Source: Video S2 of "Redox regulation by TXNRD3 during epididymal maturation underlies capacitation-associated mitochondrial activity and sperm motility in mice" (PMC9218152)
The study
The authors compare epididymal sperm from wild-type mice and from mice lacking TXNRD3 (Txnrd3-/-), a redox enzyme abundant in the testis. They examine sperm form, movement, protein oxidation and mitochondria before and after capacitation, the maturation step induced here by 90 min of incubation in capacitating medium.

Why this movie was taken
To see how sperm swim freely, not tethered, in both genotypes. Four panels: wild type (wt) left, Txnrd3-/- right; non-capacitated top, capacitated bottom. Transmitted-light greyscale images, with no fluorescent marker. According to the text, the free-swimming sperm were in 0.3% methylcellulose, which mimics the viscous female reproductive tract, and were filmed at 50 frames per second for 2 s at 37 °C. The label on the movie says each clip is 1 s, played at half speed; the difference is not explained. No clock or scale bar is visible in the frames supplied.

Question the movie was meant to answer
How do free-swimming sperm of the two genotypes move, before and after incubation under capacitating conditions?

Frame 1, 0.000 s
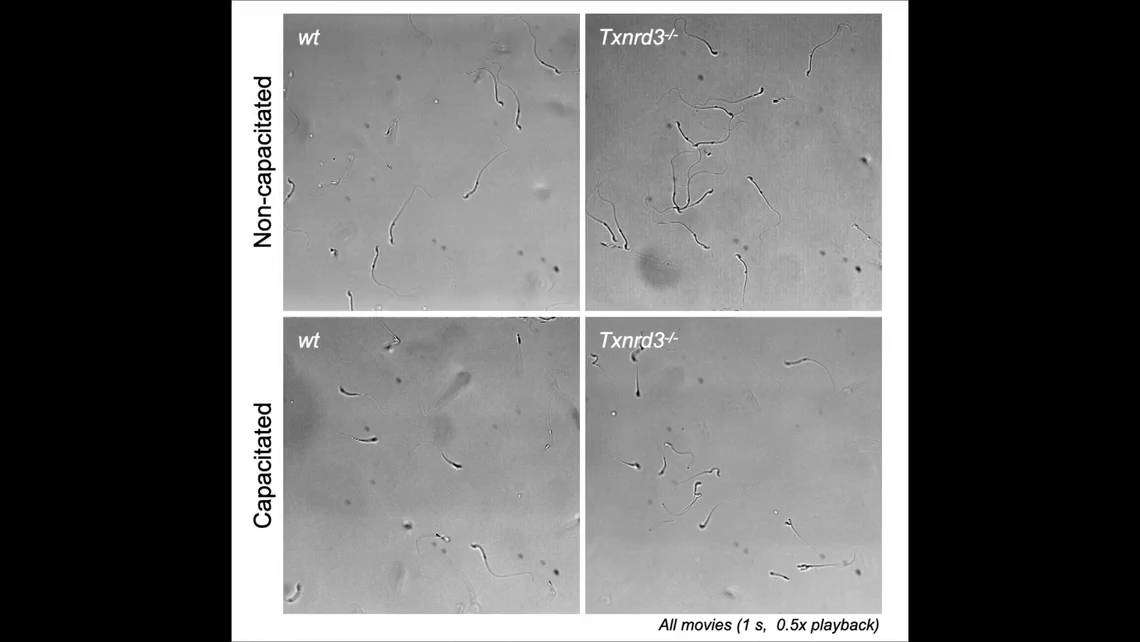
Each sperm is a self-propelled cell: a hooked head carrying the DNA, a thicker midpiece wrapped in mitochondria, and a long tapering principal piece. Axonemal dyneins burn ATP to slide microtubules and bend the flagellum, while outer dense fibres, heavily disulfide-crosslinked in mature sperm, stiffen it. In capacitation, bicarbonate-driven cAMP/PKA signalling and CatSper calcium entry normally turn a shallow, fairly symmetric beat into deep, asymmetric hyperactivated bending, useful in viscous fluid. TXNRD3 probably helps set thiol-disulfide balance while these structures are built and mature, so the test is whether its loss alters the beat, especially after capacitation.

Txnrd3-/- males clearly make sperm with head, midpiece and long tail. Before capacitation, most in-focus flagella of both genotypes hold extended, gentle curves; several knockout cells overlap or touch in a cluster, and some carry a dark bead along the flagellum, possibly a retained cytoplasmic droplet. After capacitation, many cells show only a short stretch of flagellum, probably because the rest lies out of focus as cells tilt or roll. Several capacitated knockout sperm are sharply bent near the head, whereas in-focus wild-type cells look straighter or mildly curved. One instant cannot tell a fixed hairpin from a passing deep bend, nor show who is swimming.

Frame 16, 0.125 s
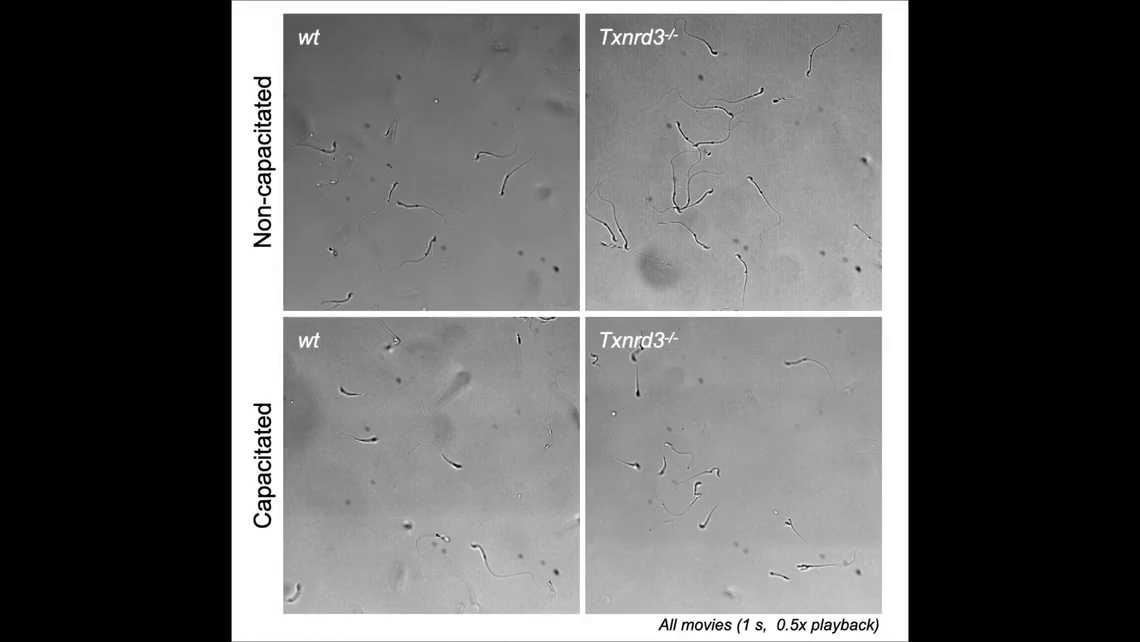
Non-capacitated wild-type sperm are swimming head-first, driven by bends that dynein-powered sliding sends along the flagellum. One central cell advances most of a cell length while its flagellum passes from one curvature through near-straight to the opposite curvature, as expected when dyneins on opposite sides of the axoneme take turns dominating. Two neighbours cross paths, one of them turning widely, and another cell enters from the left edge. A few out-of-focus or misshapen cells do not travel and are probably dead or stuck.

Nothing changes in the other three panels, including capacitated wild type, so these clips have probably not started; this stillness is not evidence of immotility, and the sharp bends in capacitated knockout sperm remain untested. The displacement is implausibly fast for mouse sperm at the labelled times, so I would not read speed from it.

Some swimming wild-type cells also carry a midpiece bead, so that feature is not specific to the knockout, and does not prevent swimming.

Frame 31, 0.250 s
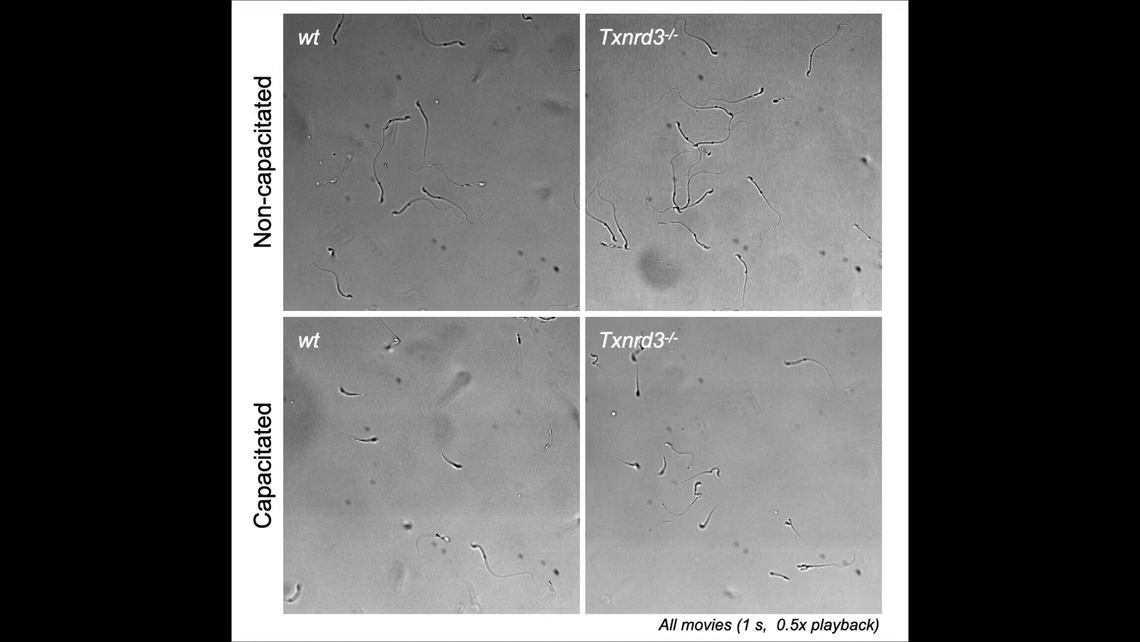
Non-capacitated wild-type sperm keep swimming, and the bends travelling along their flagella carry most of them head-first by roughly half to one cell length. Flagella pass through C-shaped, S-shaped and nearly straight forms without holding a tight fold. Paths curve strongly, and most free cells turn clockwise as viewed: the left-edge entrant veers from rightward to downward, and one of the upper-right pair swings from leftward to a steep upward heading. One lower central cell and a sperm entering from the top turn the other way. In other work, mouse sperm that do not roll circle clockwise or counterclockwise according to which flat cheek of the head faces the surface (PMC4354980), so beat asymmetry plus resting side probably sets each path. One central sperm's head becomes bright, probably as it rolls or leaves focus.

The lower-left sperm separates beating from swimming. Its head stays fixed while its flagellum sweeps to the other side and changes curvature, so its dyneins and ATP supply work; the head is probably stuck to the glass. Non-travelling cells therefore need not be dead.

The other three panels are unchanged and give no genotype or capacitation comparison yet.

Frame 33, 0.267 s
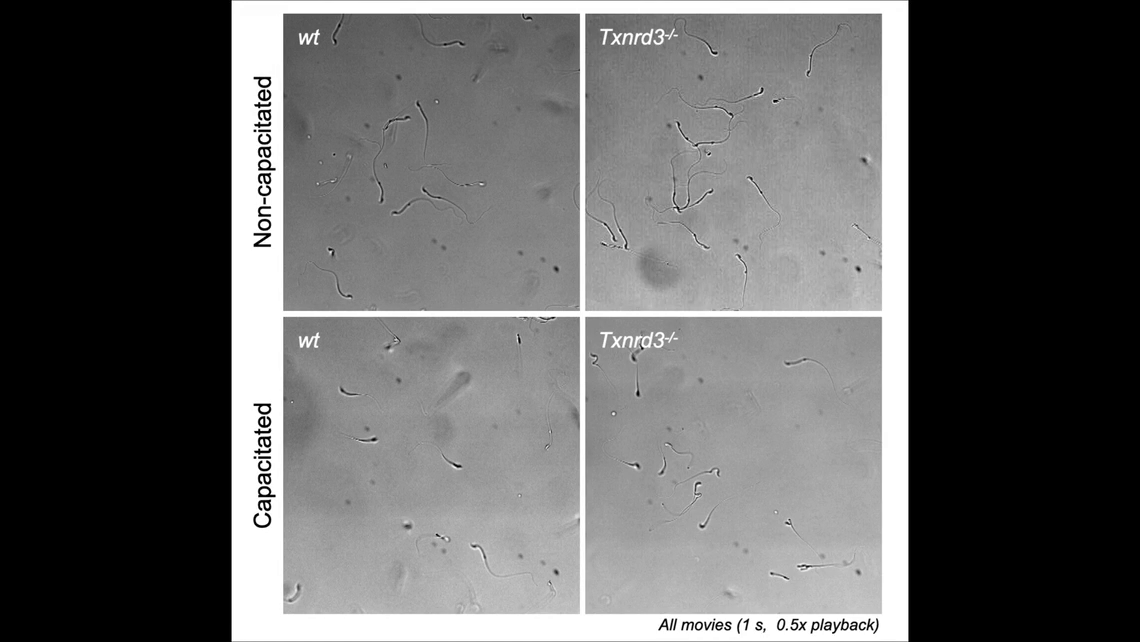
No sperm in any panel visibly changes over this interval, including the non-capacitated wild-type cells that were swimming until now and the tethered cell whose flagellum was sweeping. Separate cells at different phases of their beat would not all halt together, because each flagellum is driven by its own dyneins and ATP supply. The shared stillness therefore most likely means that the wild-type clip has reached its last image and is being held on screen.

It says nothing about a pause in beating, loss of energy or immotility. The capacitated wild-type cells and both knockout panels still have not moved at any point, so the sharp bends near the heads of capacitated knockout sperm could still be either fixed folds or momentary deep bends.

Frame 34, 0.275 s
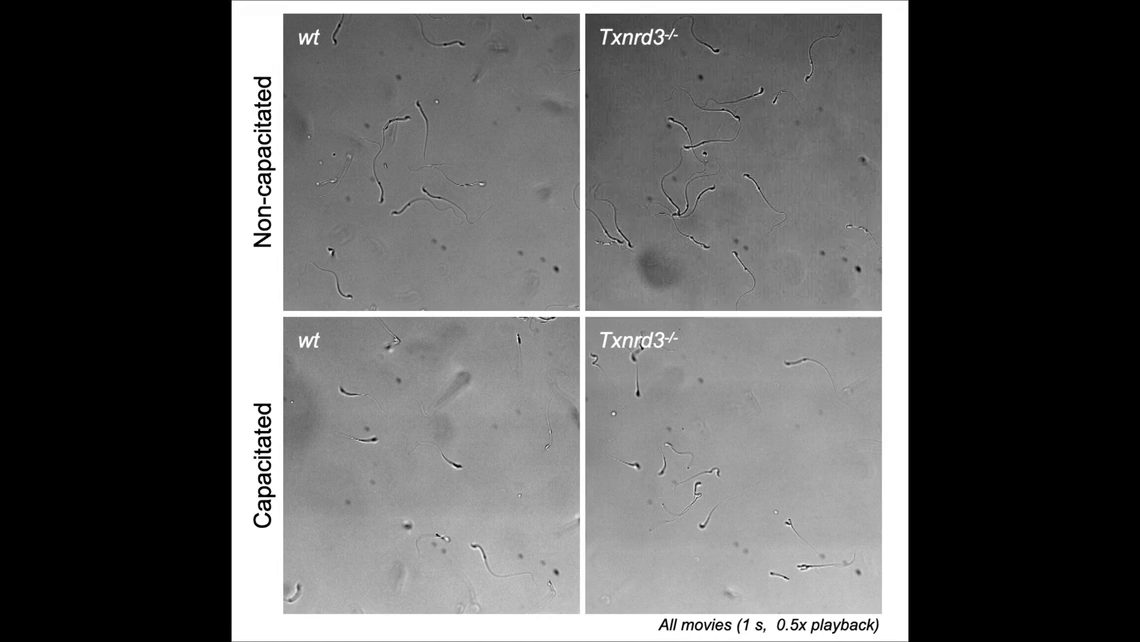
Non-capacitated Txnrd3-/- sperm now swim, so their dyneins, axoneme and ATP supply can bend the flagellum and move the cell without TXNRD3. Several cells, including two in the upper cluster, one right of centre and one at the right edge, advance head-first by a small fraction of a cell length. The lowest cell's curve near the head straightens as a bend appears farther down its flagellum, as expected for a wave travelling tailward.

In the cluster, two heads stay together almost in place while their flagella change from nearly upright to curved. Their heads are probably stuck to each other or to the glass, so lack of travel is not lack of beating. Flagellar beads persist on swimming cells here too.

Non-capacitated wild-type cells remain still, as expected if their clip has ended and the panels play in turn. Both capacitated panels are unchanged, leaving the sharp bends untested.

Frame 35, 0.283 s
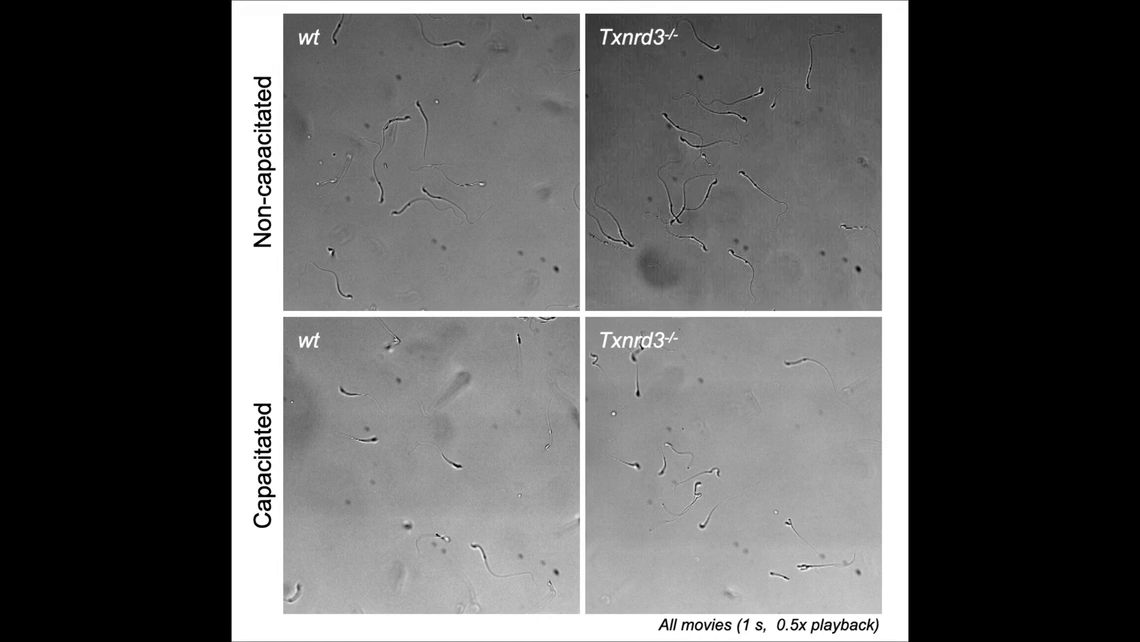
Non-capacitated Txnrd3-/- sperm keep swimming head-first by passing bends tailward, so without TXNRD3 the dyneins can still build a coordinated travelling wave. The cell near the upper right shows this best: its S-shaped flagellum becomes nearly straight, with a turn left only close to the tip, as its head moves forward. In the cell right of centre, the head advances while a distal bend stays nearly in place, so that bend moves tailward relative to the cell, as expected in viscous fluid where thrust comes from pushing against the medium. The lowest cell's tail tip swings across as its curvature shifts.

The two heads I called probably stuck now shift forward and separate, leaving their flagella crossed like an X, so any attachment to each other or the glass was weak or absent.

No non-capacitated knockout flagellum in focus holds a tight fold near the head. The other three panels remain still, so the capacitated comparison is still pending.

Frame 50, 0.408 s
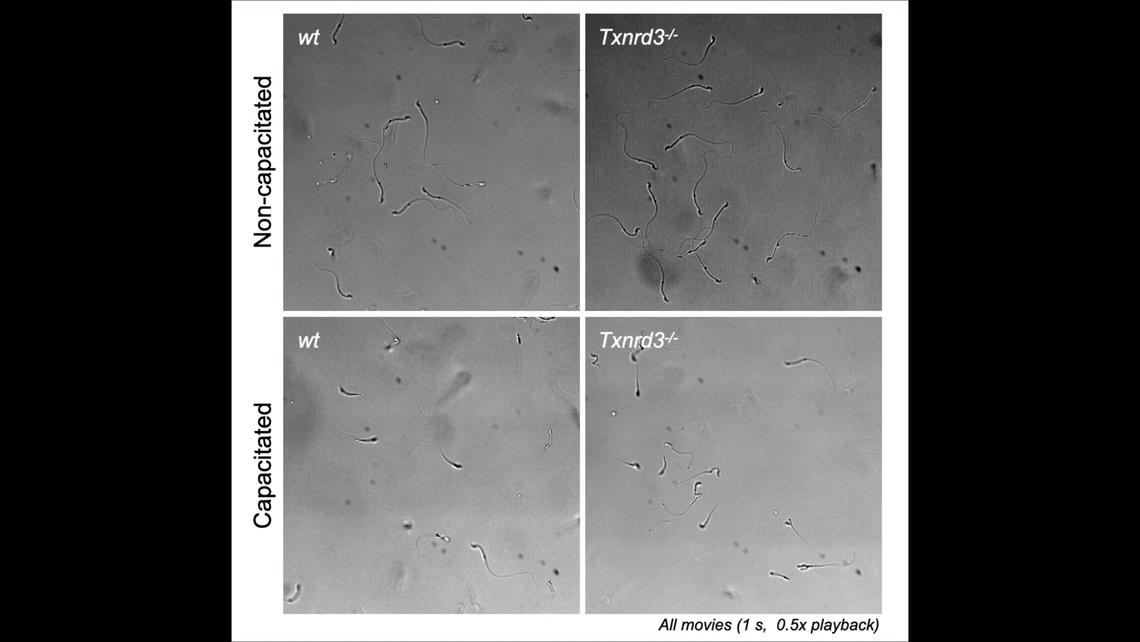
Non-capacitated Txnrd3-/- sperm sustain vigorous swimming, so without TXNRD3 they still have the dynein activity and ATP to swim on through repeated beats. Most cells move head-first by half a cell length or more while their flagella alternate between C, S and nearly straight shapes. The crossed pair parts completely, one sperm heading down and the other curving up to the right, which confirms that they were not firmly attached.

Many knockout cells turn counterclockwise as viewed, such as the upper-right sperm swinging from downward to up and right, while at least one near the top turns the other way. Wild-type paths also curved, so turning is not specific to the knockout; it probably reflects asymmetric bending or drag near the glass.

One sperm in the upper cluster keeps its head and midpiece nearly fixed while its distal flagellum undulates, so it is probably tethered. A left-hand cell ends with a hooked bend near its head, which may be passing. The other panels remain still.

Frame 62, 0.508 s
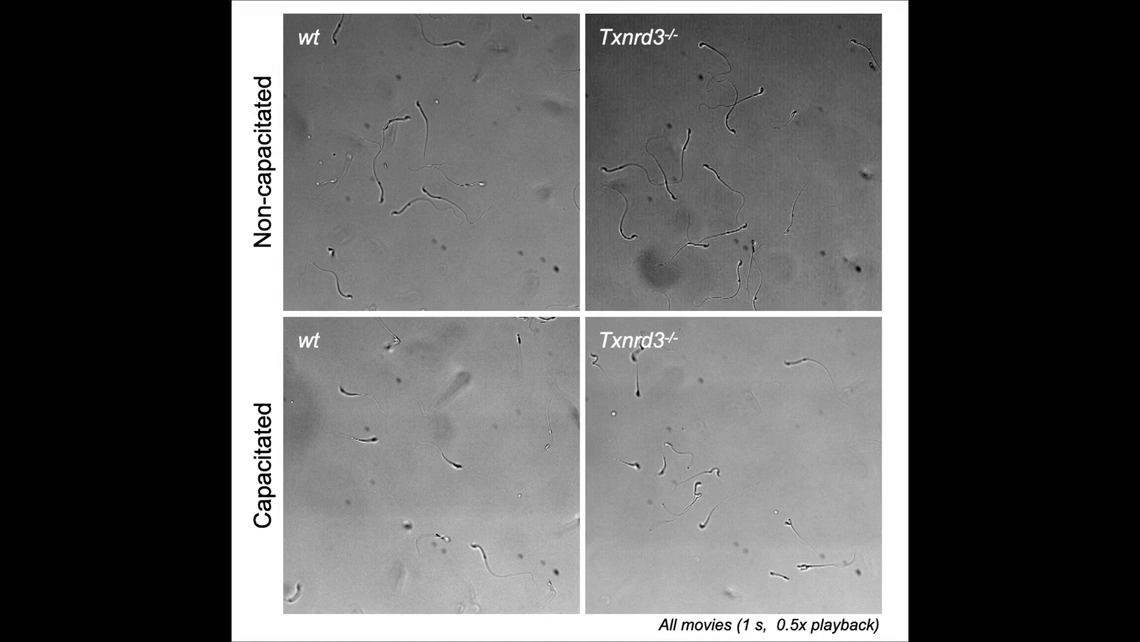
Non-capacitated Txnrd3-/- sperm keep swimming in strongly curved paths, and most free cells turn counterclockwise as viewed, many through a quarter turn or more. In the left-centre group, one swings from left to down-right, another from down-right to up, and a third from up to left. They cross and separate without stopping. Over this clip nine of eleven followed free cells turn counterclockwise, whereas most wild-type cells (five of seven) turned clockwise. A shared direction suggests a beat asymmetry acting near a surface rather than chance collisions, but need not reflect genotype: non-rolling mouse sperm circle counterclockwise with the right cheek of the head against the surface and clockwise with the left (PMC4354980), so the two fields may differ in which side most cells rest on. The upper sperm turning clockwise probably lies on its other cheek.

The left-hand sperm's hooked bend near its head straightens and then reforms toward the same side. This shows that the hook was a passing phase of a biased beat, and that loss of TXNRD3 has not locked this flagellum in a fold.

The tethered upper sperm still reshapes its flagellum while its head stays put. Both capacitated panels and the wild-type panel remain still, so sharp bends in capacitated knockout cells are untested.

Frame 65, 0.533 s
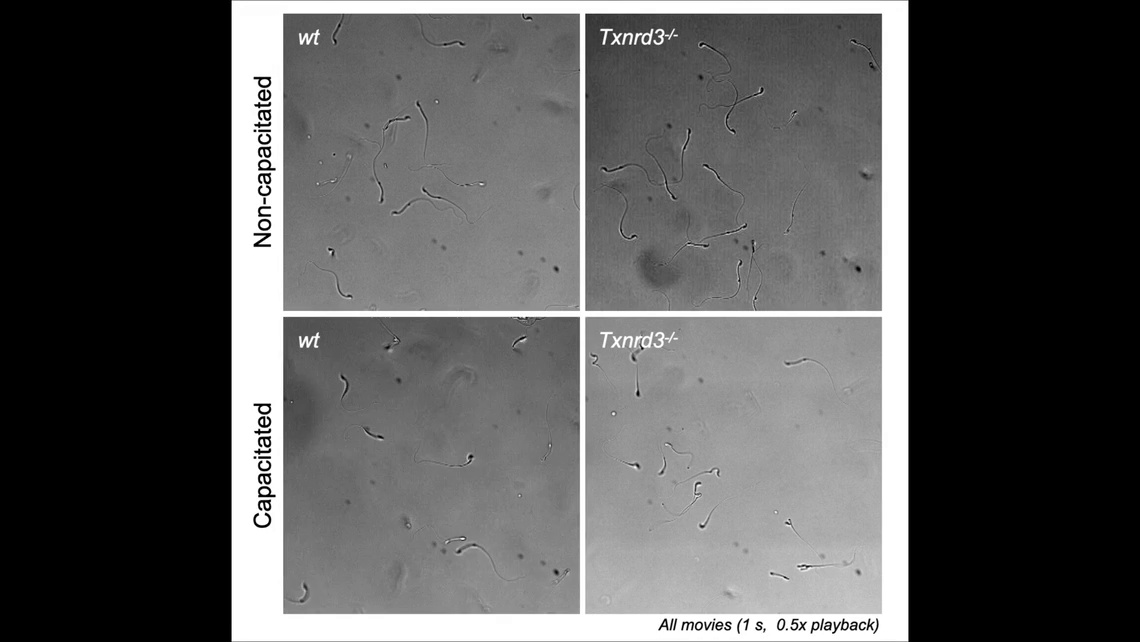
Capacitated wild-type sperm now swim, and several throw deep bends into the flagellum close to the head. The central cell, only mildly bent before, curls its head and anterior midpiece into a sharp upward hook. The cell to its upper left swings its head from rightward to upward and then down-right, so a deep bend forms and reverses. Its upper neighbour turns from facing left to facing up as its flagellum becomes S-shaped. These heads swing widely but advance little, whereas the lower-right sperm moves a short way head-first while its midpiece curvature reverses.

Deep bending with limited progress fits hyperactivation, known to depend on CatSper calcium entry, though this excerpt is too short to establish it. Some cells blur or brighten, probably from rolling or tilting.

My early impression that capacitated wild-type cells were straighter was a snapshot effect, since they too form sharp hooks. The capacitated knockout panel is still, so whether its bends persist is unknown.

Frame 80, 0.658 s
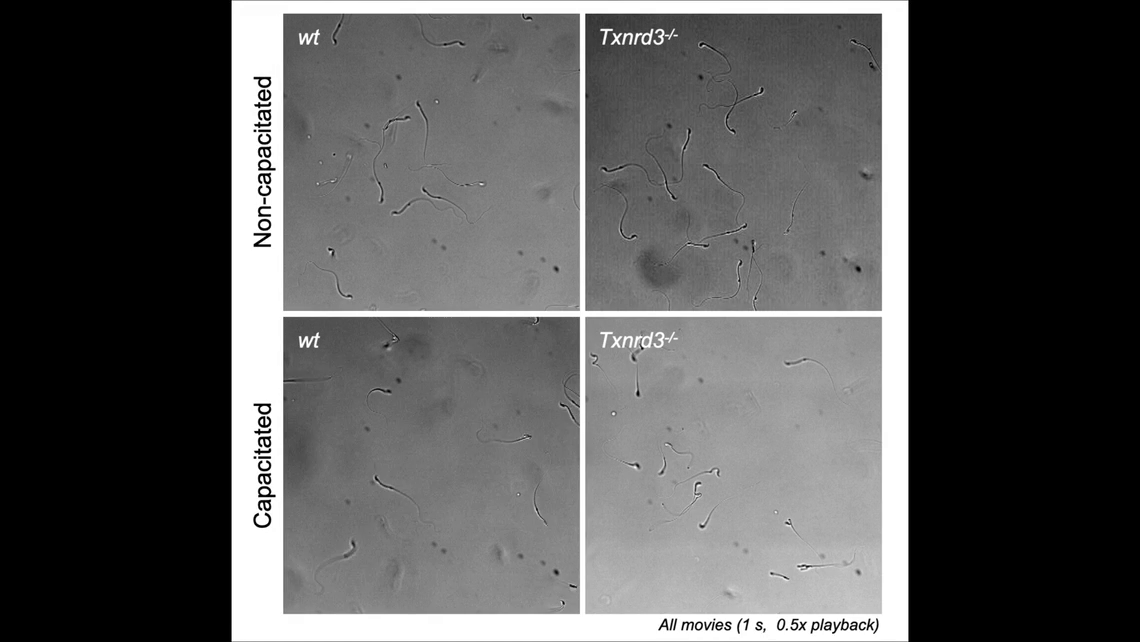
Capacitated wild-type sperm combine deep bends near the head with real progress, so my earlier "advance little" reflected too short an excerpt. The lower-centre cell drives head-first up and left by more than a cell length while bends move down its flagellum. The central cell's sharp hook opens and it advances to the right, with a curl now near its tail tip. The upper-left cell keeps tossing its head between upward and rightward, with C-shaped hooks forming and relaxing, yet drifts only about half a cell length. Its neighbour leaves past the left edge.

This mix fits hyperactivation: in other work, deep bends help mammalian sperm progress through viscous fluid, probably by pushing harder against it. Flagella also shorten and reappear as cells change focus, consistent with rolling or tilting.

One sharply bent cell at the top stays rigid and is probably dead or stuck, so wild-type cells can hold a fixed bend too. Capacitated knockout sperm have still not moved.

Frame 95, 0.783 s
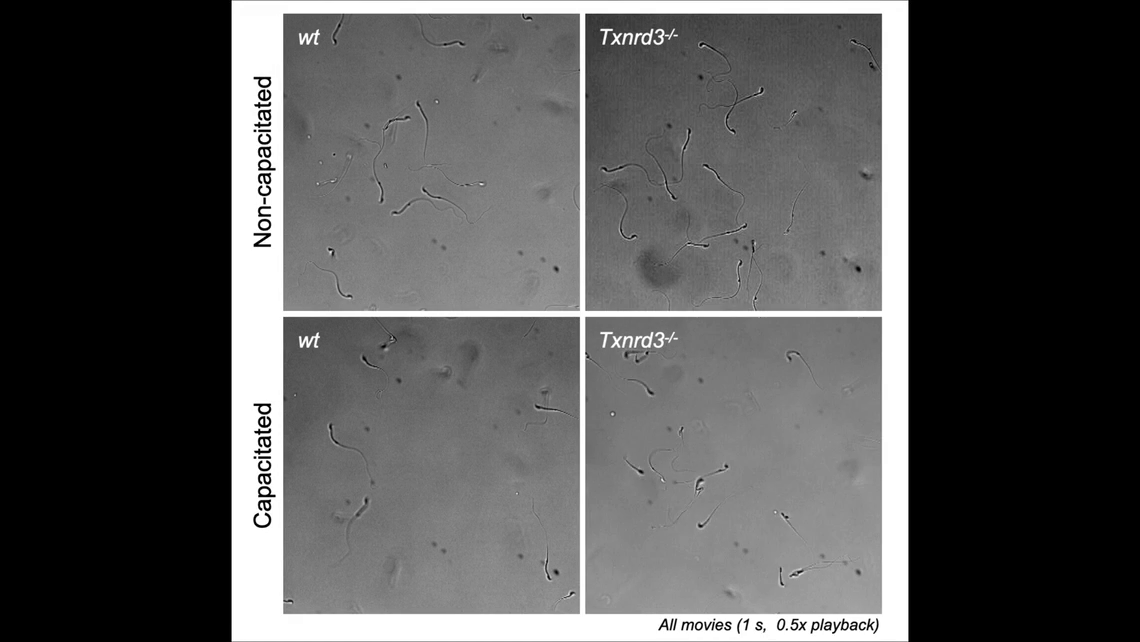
Capacitated wild-type sperm keep progressing head-first while bending strongly, until their clip apparently ends. The lower-centre cell drives farther up and left as its flagellum changes from fairly straight to S-shaped. The upper-left cell's C-shaped hook opens, and the cell swims up and left; the lower-left cell advances upward while it hooks and opens near its head several times, always folding toward the same side. Hooks are therefore phases of a one-sided beat that still propels them.

Capacitated Txnrd3-/- sperm start to change only at the end, showing that at least some still bend their flagella actively. One central cell's sharp hook opens to nearly straight, while the upper-right cell, gently curved before, forms a hook near its head. Some knockout hooks are therefore reversible, and no permanent structural fold is needed to explain them. A central cell remains sharply bent, and another below it barely changes; either could be stuck or immotile.

Most recognisable knockout cells shift little, but the first two images of a clip cannot show whether they progress less than wild type.

